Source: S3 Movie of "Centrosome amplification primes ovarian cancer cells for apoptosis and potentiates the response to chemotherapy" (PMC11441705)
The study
The authors use the human epithelial ovarian cancer line OVCAR8 carrying a doxycycline-inducible PLK4 transgene. Doxycycline for 72 h before filming gives cells extra centrosomes (PLK4OE); DMSO-treated cells are the control (PLK4Ctl). They film single cells and their descendants during drug treatment, recording divisions and fates.

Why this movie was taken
It gives representative fields of both populations in combined chemotherapy, 100 µM Carboplatin (DNA damaging) plus 3.3 nM Paclitaxel (microtubule stabilising). Left panel: PLK4Ctl; right panel: PLK4OE. Gray is brightfield (single slice); yellow is H2B-RFP, which labels chromatin and is used to follow chromosomes in mitosis and chromatin compaction. Centrosomes are not labelled. Spinning-disk microscope, 20× objective, 10 H2B-RFP slices 3 µm apart, one time point every 10 min for 72 h; the printed clock runs from 00:00 to 72:00 h. Scale bar 50 µm.

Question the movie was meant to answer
How do cells with and without induced extra centrosomes divide, and what becomes of them and their progeny, during combined Carboplatin and Paclitaxel exposure?

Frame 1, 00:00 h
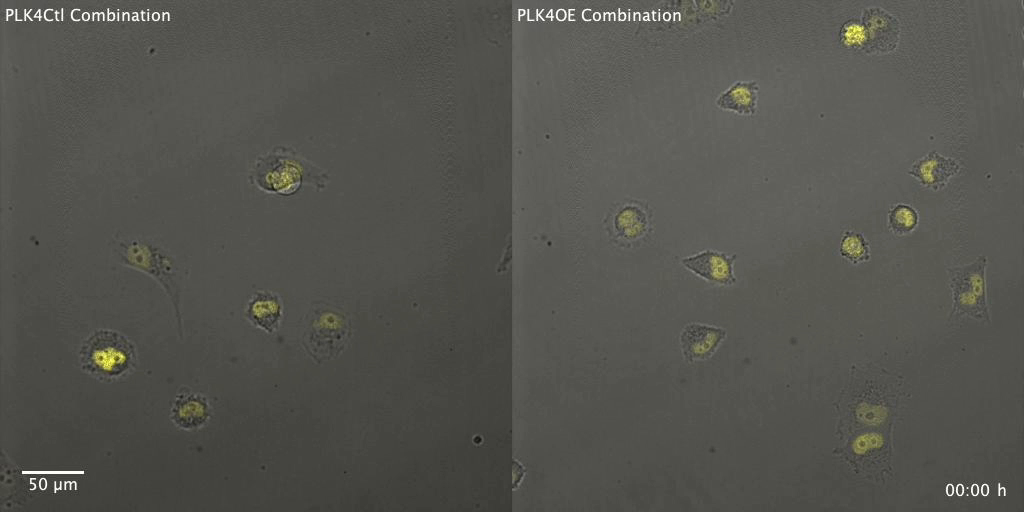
These OVCAR8 cells are ovarian cancer cells that normally duplicate their centrosome pair once per cycle, so that two poles organise a bipolar spindle and split the chromosomes evenly. PLK4 drives that duplication, and its overexpression gives the PLK4OE cells surplus centrosomes that can form extra poles unless they are clustered. The centrosomes are unlabelled, so their number is inferred from the treatment. Carboplatin crosslinks DNA, which stalls replication and activates checkpoints. Paclitaxel stabilises microtubules, and at low nanomolar doses in other cancer cells it tends to promote multipolar divisions rather than a lasting mitotic block. The movie asks whether extra centrosomes change how cells divide and whether their progeny survive this combination.

At the start, most cells in both populations are in interphase: H2B-RFP fills nuclei that still contain dark nucleoli, and many cells are attached and spread, one control cell with a long tail. Brightness differs widely between nuclei, probably reflecting reporter expression as well as compaction. Several nuclei are lobed, and two lie close together in a spread PLK4OE area, either a binucleate cell or touching neighbours. Clumped chromatin in a rounded, refractile control body and in a bright PLK4OE cell could mean mitosis or death; one frame cannot decide. No clear metaphase plate or anaphase is visible.

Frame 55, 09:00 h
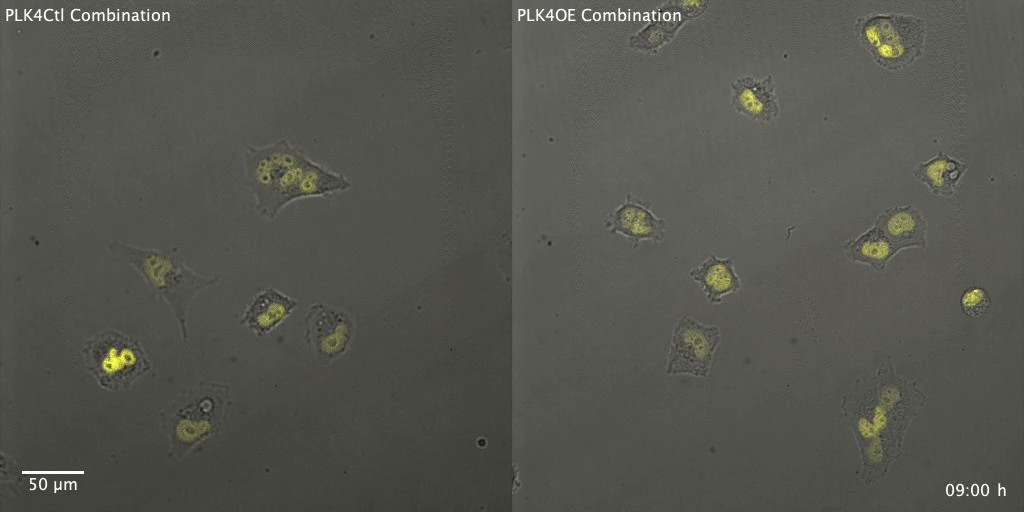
PLK4OE cells pass through mitosis quickly, and several cleave into two rounded halves that soon lie within one outline again. A bright cell splits in two by 00:20 h, and its parts settle back together against a neighbour by 01:30 h. An elongated cell rounds up at 03:40 h; its H2B-RFP is a multi-armed figure at 04:30 h but a clean plate by 04:50 h, and at 05:10 h each of two rounded halves holds a compact chromatin plate. Extra poles clustering into a bipolar spindle would explain this, and low-dose paclitaxel spindles can also start multipolar and refocus in breast cancer cells (PMC10602348). By 05:40 h the halves share one outline with two nuclei, so the furrow has probably regressed, although overlapping sisters would look similar. A third cell follows, from a lobed figure at 08:00 h through two bodies at 08:30 h to one outline by 08:50 h.

In the lower group two cells divide in turn, with plates at 03:50 and 06:10 h and bipolar anaphases at 04:10 and 06:30 h, giving four nuclei. Another cell has just rounded up with condensing chromatin.

No control mitosis is evident. The refractile control body was alive: it flattened beside its neighbour, and their outline now holds many small nuclei, as expected after defective mitotic exit.

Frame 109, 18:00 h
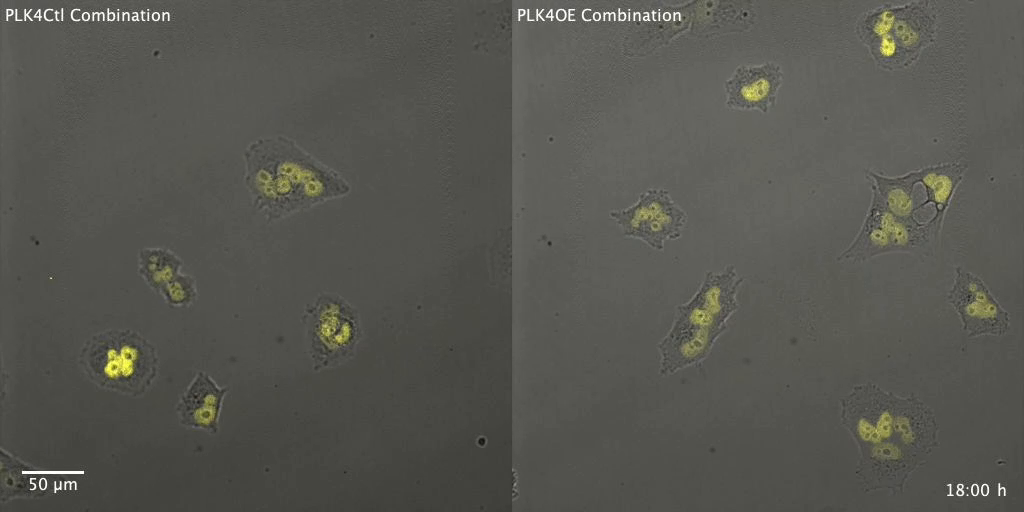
Two PLK4OE cells divide on what look like tripolar spindles, though poles are unseen. The right-hand cell forms a Y-shaped H2B-RFP figure at 09:20 h and separates into about three chromatin masses in pinched bodies at 09:50 to 10:00 h; by 10:20 h they lie in one outline with an irregular nuclear cluster. A second cell condenses at 12:40 h, and three compact masses occupy separate rounded bodies at 13:30 h. Its neighbour's large nucleus stays in interphase, so the two were probably separate cells, since nuclei sharing cytoplasm usually enter mitosis together. Its three nuclei decondense and lie clustered by 18:00 h. Incomplete cytokinesis with refusion is likely in both, but touching sisters would look similar.

Control cells also divide. A rounded cell makes a clean plate at 11:10 h and a bipolar anaphase at 11:30 h, before its daughters tuck together against a dimmer neighbour. That group rounds up and breaks into three bodies at 16:10 h, so the neighbour probably divided too. The tailed cell stays condensed from about 14:10 to 16:30 h, then cleaves at 16:50 h into two bodies holding several uneven nuclei. This delay and missegregation without induced centrosomes fit a contribution from paclitaxel. No death is evident.

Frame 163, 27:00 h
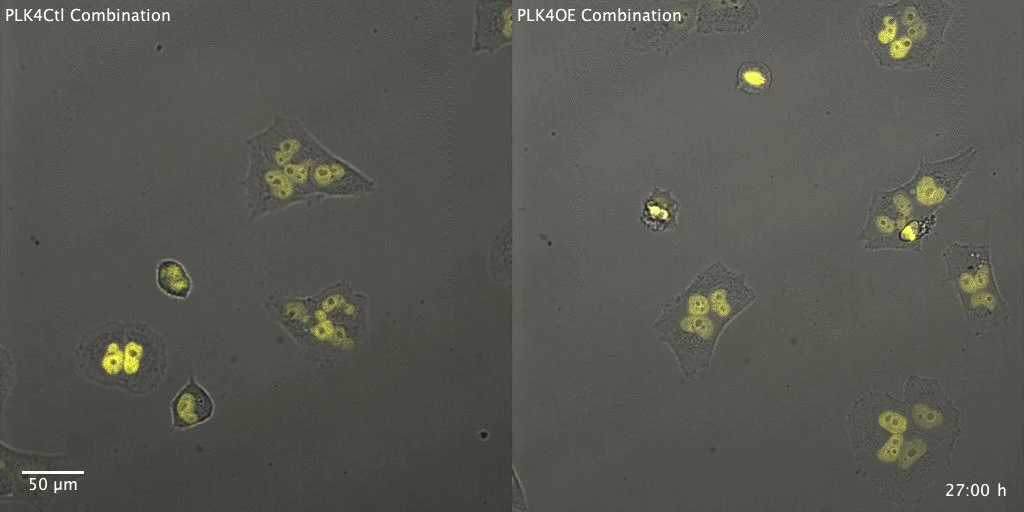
Two PLK4OE cells die in this interval, the first clear deaths in the movie. The cell that pinched and reformed one outline near 08:30 h abruptly contracts at 21:20 h, and by 21:40 h part of its H2B-RFP has collapsed into bright clumps within a blebbing body. A dimmer nucleus stays intact alongside, so only part of that multinucleate outline died; the two halves may have been separate sisters after all. In the touching group, the large interphase nucleus turns coarse at 24:50 h, shrinks by 25:00 h and is a dense cap in a blebbing body by 25:20 h, while about three small nuclei persist, supporting its separateness from the tripolar progeny. Neither cell forms a mitotic figure first, which fits apoptosis from interphase. DNA damage and chromosome imbalance could both contribute.

A third PLK4OE cell enters mitosis at 25:20 h. It is round, with a plate bearing a side projection at 25:30 h, and is still condensed at 27:00 h, so division is probably delayed.

No control cell visibly dies. The pinched control cell resolves into two bodies between about 19:00 and 22:00 h, then regains one outline by 22:30 h, through refusion or overlap. It later rounds up without strong chromatin condensation, leaving its fate open.

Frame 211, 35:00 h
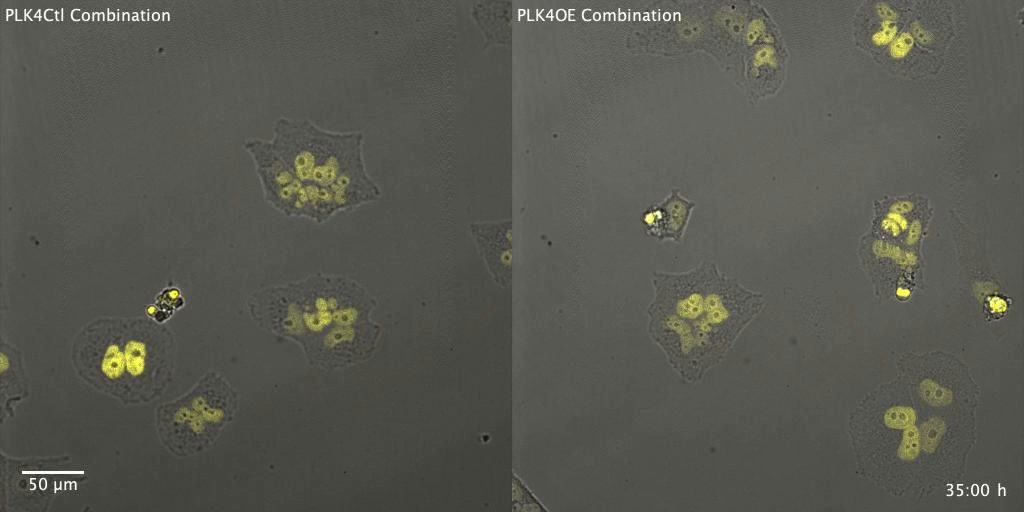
Control cells now show both divisions and deaths. The lower cell makes a clean bipolar anaphase, with a plate at 27:50 h and two rounded halves at 28:00 h, but soon holds two lobed nuclei in one apparent outline. In the crowded upper outline, two bodies form plates while neighbouring nuclei stay in interphase, favouring overlapping cells. One keeps its plate about two hours and splits at 30:50 h; the other exits in bulging lobes at 32:10 h. Both flatten into many small nuclei, consistent with missegregation. The rounded product of the tailed cell behaves as two cells: one blebs at 29:00 h, the other stays intact until it blebs at 32:10 h. These first clear control deaths follow no plate or anaphase, and their separate timing suggests the sisters had separated.

In PLK4OE, the delayed mitosis ends at 27:20 h as two chromatin-bearing bodies and a nearly empty third, then one outline. A cell in the touching group condenses into a star by 28:20 h, bulges into several bodies at 29:10 h and keeps a cluster of bright lobes. A central-outline cell forms a multi-armed figure, splits into about three bodies at 30:30 h and regains small nuclei by 31:00 h. Both fit multipolar exits. The right-hand tripolar progeny lose one compartment to apoptosis-like collapse at 27:10 h, while a faint nucleus survives beside it.

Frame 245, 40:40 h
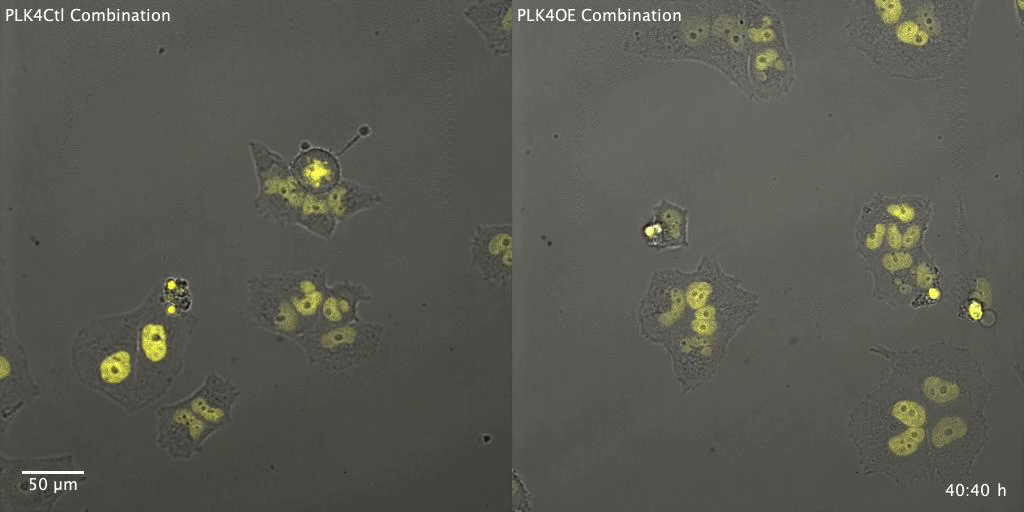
A binucleate control cell enters mitosis, so carrying two nuclei did not stop its cycle. In the crowded upper group, cell edges retract into long processes from about 37:50 h. Two large nuclei turn coarse side by side at 40:00 h and condense together at 40:10 h, as expected in shared cytoplasm; by 40:40 h the cell is round with its chromatin in a star. Its neighbours, which left defective mitoses near 31:00 and 32:00 h, keep interphase nuclei. The arms suggest chromosomes attached to more than two poles, plausibly through paclitaxel or centrosomes carried over from failed division, though the spindle is unseen.

The bright control pair moves apart across a border that becomes clear after 36:50 h, so these are two mononucleate cells, possibly sisters, rather than one binucleate cell.

In the PLK4OE group, the bright chromatin left after mitosis resolves into several rounded nuclei by 40:40 h, favouring micronucleated survival over death. The adjacent corpse stays condensed. The small survivor beside another corpse keeps an intact interphase nucleus. No new death is evident.

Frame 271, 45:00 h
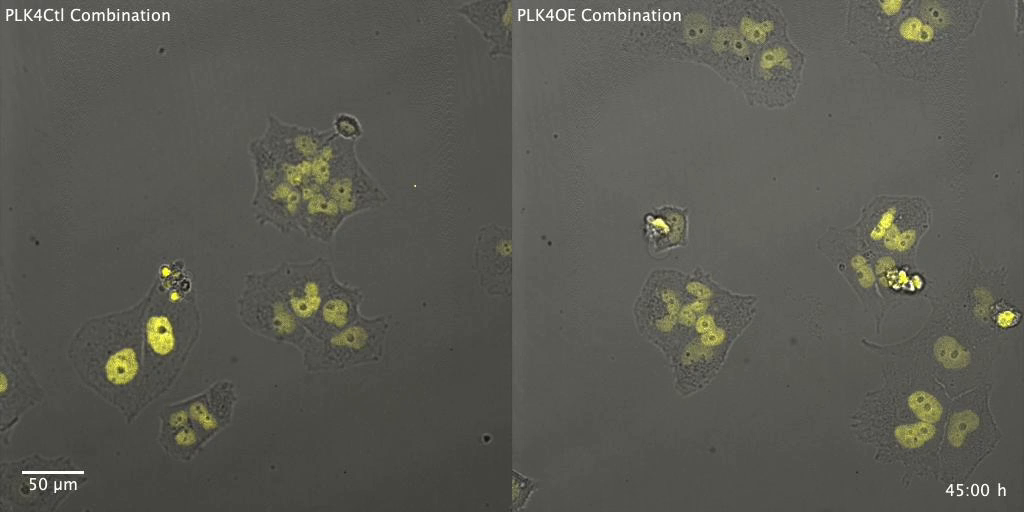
Both populations segregate chromosomes on what look like multipolar spindles, though poles are unseen. In the central PLK4OE outline, one large nucleus condenses into a three-armed figure by 43:20 h, splits abruptly into about three masses at 44:10 h, and has decondensed into small nuclei by 45:00 h. A transient pocket forms around one mass, but no separate daughters persist. Neighbouring nuclei stay in interphase, so the outline probably holds overlapping cells.

The control star becomes a thick plate with extra chromatin at 41:20 h, and at 41:40 h two main masses separate with stray fragments between and beside them. The cell bulges into several bodies by 41:50 h. Most of its products flatten into a cluster of nuclei, but one small body holding faint H2B-RFP stays separate at the group's edge and rounds up by 43:30 h. Cytokinesis therefore partly succeeded and was very unequal. A control cell at the field's edge also passes from condensation to respreading between 41:20 and 42:50 h, with part of it out of view.

In the right-hand PLK4OE group, a cell with a lobed nucleus and micronucleus collapses into bright fragments at 42:20 h. It never condenses for mitosis first, fitting apoptosis from interphase. Below, spreading borders separate one binucleate and two mononucleate survivors.

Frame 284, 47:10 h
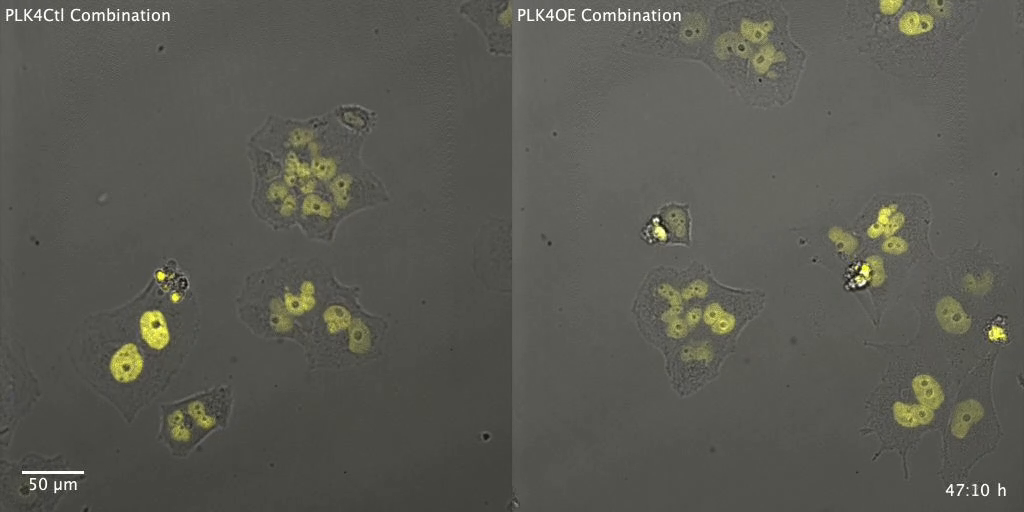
Both populations stay in interphase through these two hours, with no new mitosis or clear death, so the recent defective divisions have left cells that survive, at least for now, as multinucleate or micronucleated cells. In the central PLK4OE outline, the small nuclei formed around the multipolar segregation stay decondensed and separate, several with visible nucleoli, and no separate daughters emerge; this supports failed cytokinesis, though overlapping cells still obscure ownership. The control cluster also keeps its many small nuclei. These cells may be in a long interphase, and the carboplatin damage checkpoint could contribute, but two hours is too short to show arrest.

In the right-hand PLK4OE group, living cells move around their dead neighbour. The fragmented corpse shifts from one side of an intact nucleus to the other, probably carried passively on a motile cell, while the nucleus beside it moves away. Corpse chromatin stays in dense clumps, and the survivor beside the other corpse, near the central outline, keeps its interphase nucleus. Neighbouring deaths have therefore not yet spread to these cells.

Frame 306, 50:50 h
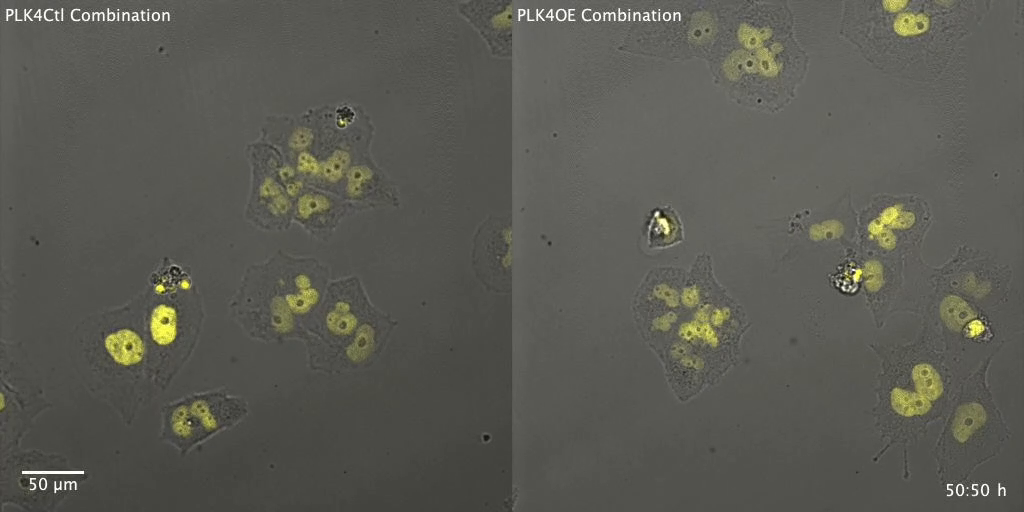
A second cell in the central PLK4OE outline goes through multipolar mitosis. Its lobed nucleus rounds up by 49:00 h, H2B-RFP condenses into a star by 49:10 h, and by 50:10 h the star has split into several diverging masses. By 50:50 h these form a cluster of small, less compact bodies with no separate daughters visible, so cytokinesis has probably failed again. Surplus poles would explain the star, but paclitaxel could contribute. Neighbouring nuclei stay in interphase, which again favours overlapping cells over one shared cytoplasm.

The small survivor beside the nearby corpse is still alive. The condensed, refractile corpse slides across it between 50:10 and 50:50 h and hides much of its nucleus, but a faint, smooth nucleus and an attached cell edge remain visible around it.

In the control, the small body left at the upper group's edge by the unequal division near 41:50 h dies. It spreads, then shrinks by about 50:00 h into a dark, granular remnant with a bright speck of H2B-RFP. Receiving too few chromosomes or too little cytoplasm could explain this. Borders emerging within that group and in the pair below show separate cells, several with multiple or lobed nuclei.

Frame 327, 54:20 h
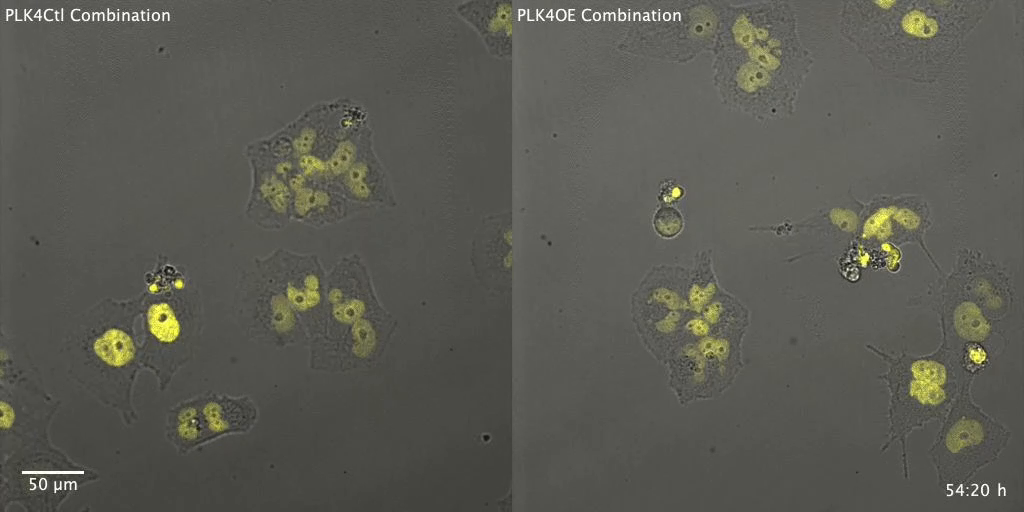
A PLK4OE cell touching a corpse dies directly from interphase. Its nucleus, intact at 51:10 h, is shrunken and bright by 51:20 h, and by 52:00 h the cell is blebbing with H2B-RFP packed into a crescent. This fast collapse without mitotic condensation fits apoptosis, plausibly from accumulated DNA damage or earlier missegregation; the neighbouring corpse need not be the cause.

The small survivor beside the other corpse emerges as a separate, attached cell with a faint intact nucleus as the corpse slides off its upper edge. It then rounds up from about 53:00 h without chromatin condensation, suggesting detachment or stress rather than mitosis.

The binucleate PLK4OE cell may be entering mitosis. By 54:20 h its edges retract into processes and both nuclei draw together, turning coarse with less distinct nucleoli.

In the central outline, the multipolar products decondense into small nuclei with nucleoli and no separate daughters emerge, supporting failed cytokinesis. Control cells remain in interphase, with no new mitosis or clear death.

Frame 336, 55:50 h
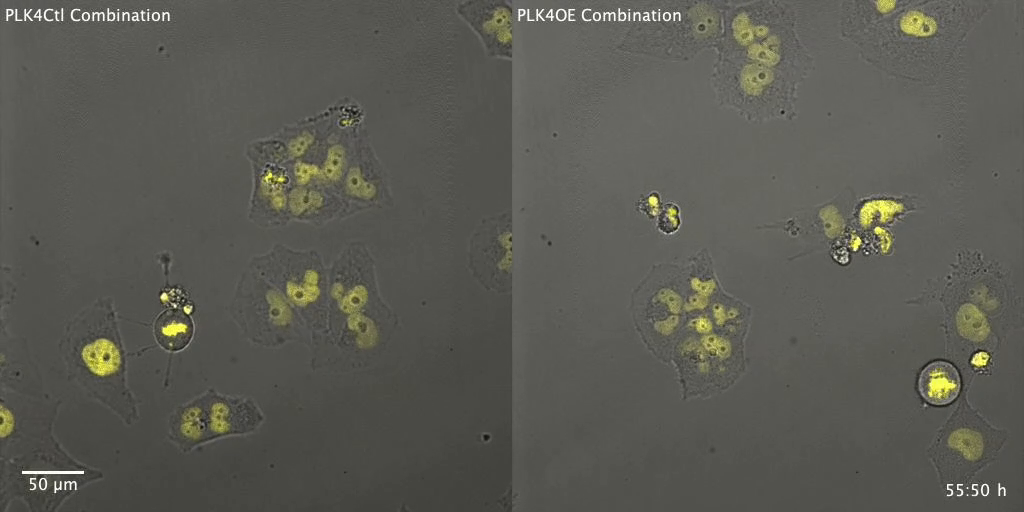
Nuclei sharing one cytoplasm are entering mitosis together. In the binucleate PLK4OE cell, both nuclei condense into one chromatin mass by 54:40 h and the cell rounds up. By 55:50 h the chromosomes form a broad, irregular plate with projections, so alignment is incomplete. Doubled chromosome content, extra poles and paclitaxel could each contribute. In the control, one cell of the bright pair condenses by 55:00 h and within 20 minutes is round with a fairly compact plate, held by retraction fibres. This resembles bipolar metaphase, though poles are unseen. Its partner stays in interphase, confirming separate cells.

Death strikes both populations from interphase. In the upper control group, one compartment collapses between 55:20 and 55:40 h into a granular body with H2B-RFP fragments, while neighbouring nuclei stay intact. The rounded PLK4OE survivor blebs by 55:20 h and its chromatin then clumps, so its rounding probably preceded apoptosis.

Beside the other PLK4OE corpses, lobed nuclei abruptly brighten and compact at 55:50 h as their cell contracts; mitotic entry or apoptosis remains possible.

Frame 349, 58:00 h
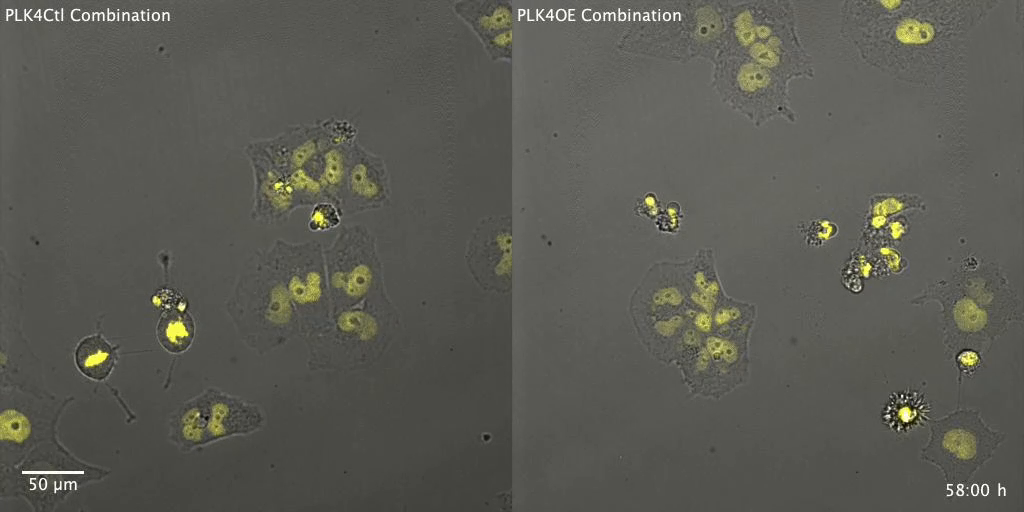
Chromosomes in the formerly binucleate PLK4OE cell never segregate: the cell dies in mitosis, the clearest mitotic death so far. It starts blebbing by 56:10 h while its H2B-RFP is still an irregular condensed mass, then shrinks as the chromatin packs into a dense ball. Unresolved spindle attachments may have prolonged mitosis, with DNA damage adding to the stress.

Interphase death continues in both populations. The PLK4OE cell with an intact nucleus beside the corpses, still spread at 57:00 h, is blebbing with clumped chromatin by 57:20 h. Over the same 20 minutes, a compartment at the lower edge of the upper control group collapses similarly. The PLK4OE nuclei that brightened at 55:50 h break into separate clumps without rounding, favouring apoptosis, although a flattened part with dimmer chromatin may be a survivor.

The first control mitosis remains condensed for over two and a half hours without anaphase, its plate broadening through misalignment or rotation. Its partner condenses at 57:00 h and forms a plate by 57:20 h.

